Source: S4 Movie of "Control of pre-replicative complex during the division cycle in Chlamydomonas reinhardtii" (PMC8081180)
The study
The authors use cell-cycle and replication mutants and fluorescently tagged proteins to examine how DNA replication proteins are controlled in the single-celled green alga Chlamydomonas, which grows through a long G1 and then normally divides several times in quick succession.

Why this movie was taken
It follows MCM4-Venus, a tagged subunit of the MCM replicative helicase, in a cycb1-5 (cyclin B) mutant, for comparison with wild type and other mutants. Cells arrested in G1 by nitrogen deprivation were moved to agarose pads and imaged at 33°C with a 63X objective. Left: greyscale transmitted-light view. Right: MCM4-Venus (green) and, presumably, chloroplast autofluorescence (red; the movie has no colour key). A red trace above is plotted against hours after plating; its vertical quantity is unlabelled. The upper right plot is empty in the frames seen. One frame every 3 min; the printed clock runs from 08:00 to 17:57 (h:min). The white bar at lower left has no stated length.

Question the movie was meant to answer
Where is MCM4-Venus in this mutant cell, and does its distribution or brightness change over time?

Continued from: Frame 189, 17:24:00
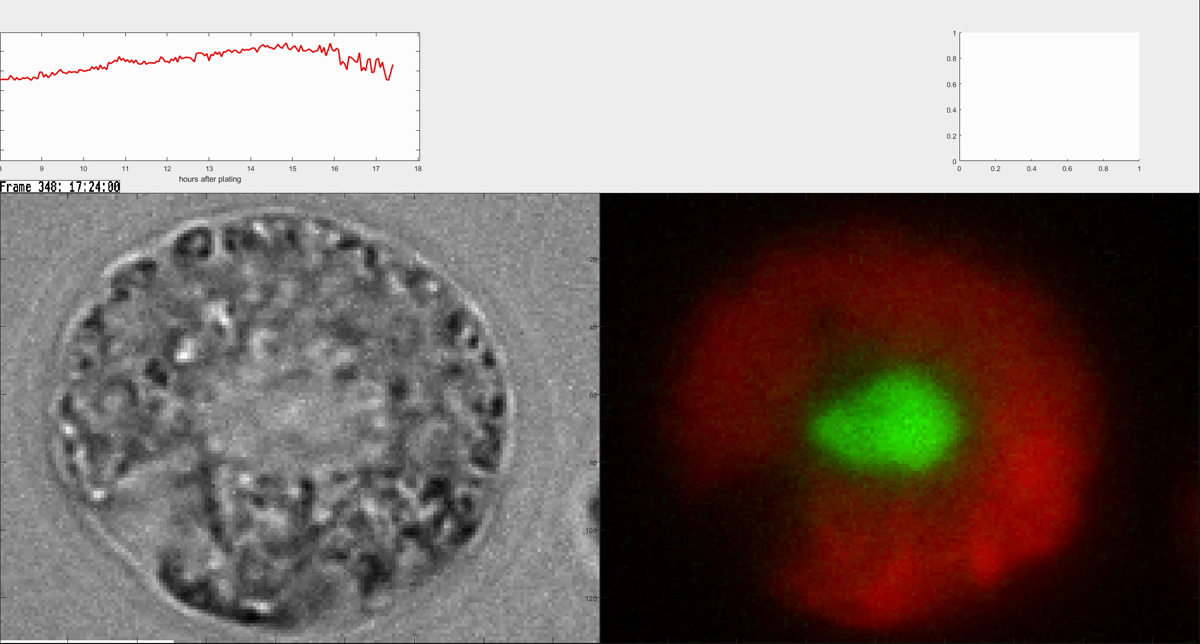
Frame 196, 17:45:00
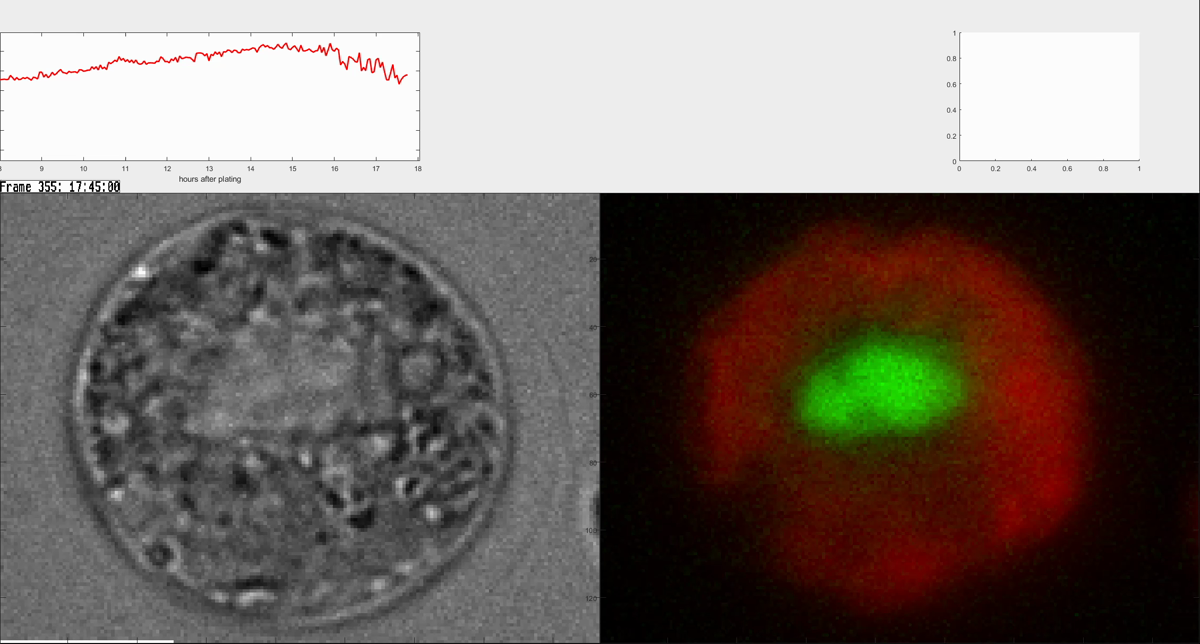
The cell remains undivided, with MCM4-Venus in one nucleus that is again bent or lobed. The tapered nucleus at 17:24 broadens, and a dent appears by about 17:30 on the side facing the cup opening and chloroplast base. The dent persists, though less sharply by 17:45, between a smaller and a larger lobe that share a continuous MCM4-filled bridge. This resembles the shape near 12:48, so the nucleus is probably still deformed beside the notch, rather than dividing; turning could bring the bend into view.

The clear wedge shrinks and is lost by 17:36, while the outline becomes rounder. Because it fades as focus shifts and a chloroplast gap remains, this does not show that the notch has closed.

In wild type, nuclear MCM4 drops briefly at each division and is degraded after the final one [PMC9448001]. Neither is evident here: the nucleus stays bright although chloroplast signal, and the trace that follows it, reach a new low. Continued high MCM4 fits a cell that entered the division phase but is blocked before or very early in mitosis.

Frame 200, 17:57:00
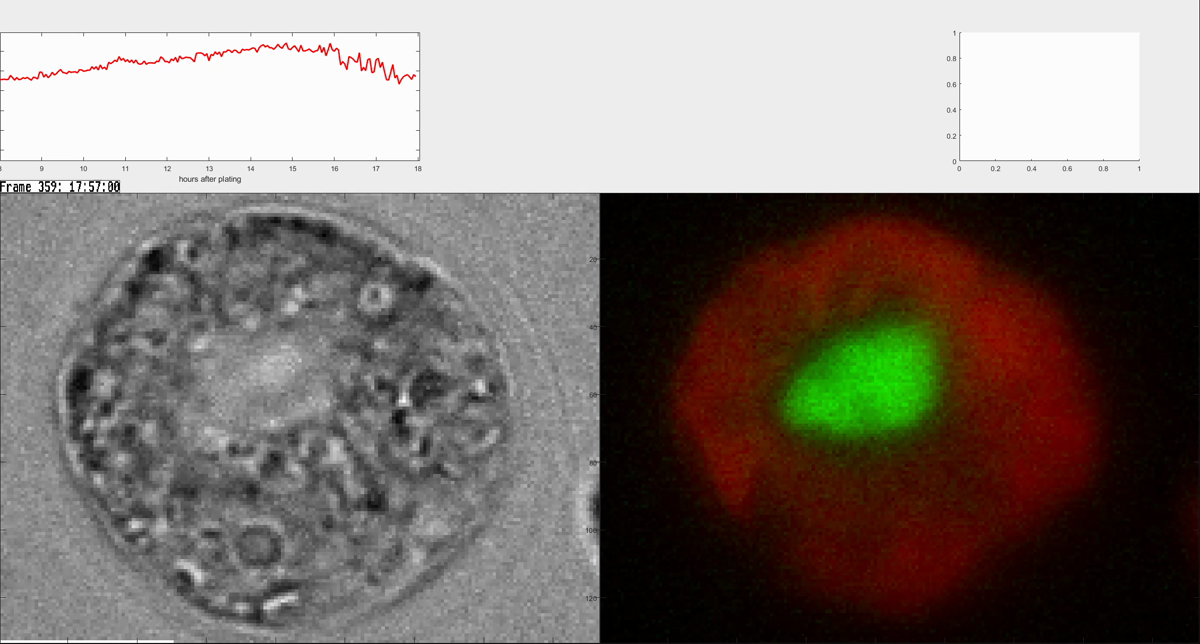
The cell ends the movie still arrested: undivided, with MCM4-Venus concentrated in one nucleus and no lasting dispersal seen over about ten hours. The nucleus is changing shape again. Its dent softens and its two lobes draw together by 17:54, leaving a compact, blunt wedge at 17:57. This reversal within minutes supports deformation or turning rather than division.

The cell outline becomes angular from 17:51, with one flank flattened, but no furrow crosses the cell. Ring-like bodies come and go as focus shifts, perhaps contractile vacuoles or the pyrenoid.

Nuclear MCM4 is as bright as at 16:09 and about twice as bright as at 08:00, in a nucleus whose visible area is about 70% larger. The falling trace records the chloroplast, whose total signal is near its 8 h level again. MCM4 therefore shows neither mitotic release nor the destruction that follows the last wild-type division. Without cyclin B, this cell probably made the early notch but never reached the stage of mitosis that releases MCM4. The movie cannot show whether the helicase is bound to DNA or how much DNA was replicated.

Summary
Chlamydomonas grows through a long G1, then cycles rapidly between S phase and mitosis. The MCM helicase is loaded on origins when CDK activity is low, and cyclin B-CDKB1 drives mitosis. Here cyclin B is inactive or nearly so. At 8 h the cell has one nucleus with faint MCM4-Venus in the hollow of the chloroplast cup. A bright MCM4 focus lasts from about 10:12 to 10:42. By 11:03 MCM4 looks brighter around a dim centre, probably the nucleolus, and the cell surface indents at the cup's mouth. The notch sharpens by 11:39 but never visibly crosses the cell. The cell keeps growing, and by 14:03 its nucleus is bent around the notch. The notch leaves view near 15:15 with a focus shift, and a clear pocket appears at the chloroplast gap from 16:03 and again near 17:00, so the notch probably persisted. The nucleus repeatedly bends and rounds up through 17:57. The cell ends undivided, with one larger MCM4-positive nucleus. This fits an arrest before or very early in mitosis; other work found that cycb1 cells form such a notch but no spindle [PMC9448001].

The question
MCM4-Venus stays in one nucleus throughout, so location is answered clearly. No frame shows the drop by about half seen at divisions in the paper's wild-type movie; the one large dip, at 09:42, dims the whole Venus image and is a display change. A dispersal lasting under about 3 minutes could be missed. Brightness is answered well in direction: mean nuclear signal roughly doubles from 08:00 to 16:09 and holds to 17:57, while nuclear area grows by about 70%. The display scale varies between frames, so exact amounts are uncertain. The plotted trace follows total chloroplast signal, not MCM4: it rises as the cell grows and falls after about 16 h while MCM4 stays high. Within the nucleus, patches, rims and lobes come and go. The movie cannot show helicase loading or DNA replication, and this is one cell.

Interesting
First, the notch forms without visible nuclear division and goes no further. The paper's cdk1-1 movie shows a similar notch beside a single MCM4-positive nucleus. Marking the cleavage site may need less cyclin B-CDK than mitosis or furrow growth, or none. I am fairly sure of the notch; image tagged EB1 and a membrane marker in three dimensions, then restore CYCB1 by returning to permissive temperature, if the allele is reversible, and see whether this same notch becomes the furrow.

Second, the nucleus enlarges and bends around the notch, most clearly at 14:03. The notch may press on it, or the centrin fibres that join basal bodies to the nucleus [PMC1174865] may hold it. The bend is clear, the cause is a guess; label the nuclear envelope and centrin, and test whether the nucleus rounds up in a centrin mutant or after microtubule loss. Measuring DNA content would test whether enlargement reflects replication.

Third, total chloroplast autofluorescence rises by nearly half to about 15 h, then falls back by 17:57 while nuclear MCM4 stays bright. Prolonged arrest may stress the chloroplast, or chlorophyll may bleach, or focus may shift. I have low confidence in stress; compare unilluminated arrested cells using chlorophyll content and photosynthetic efficiency, with z-stacks to exclude focus.

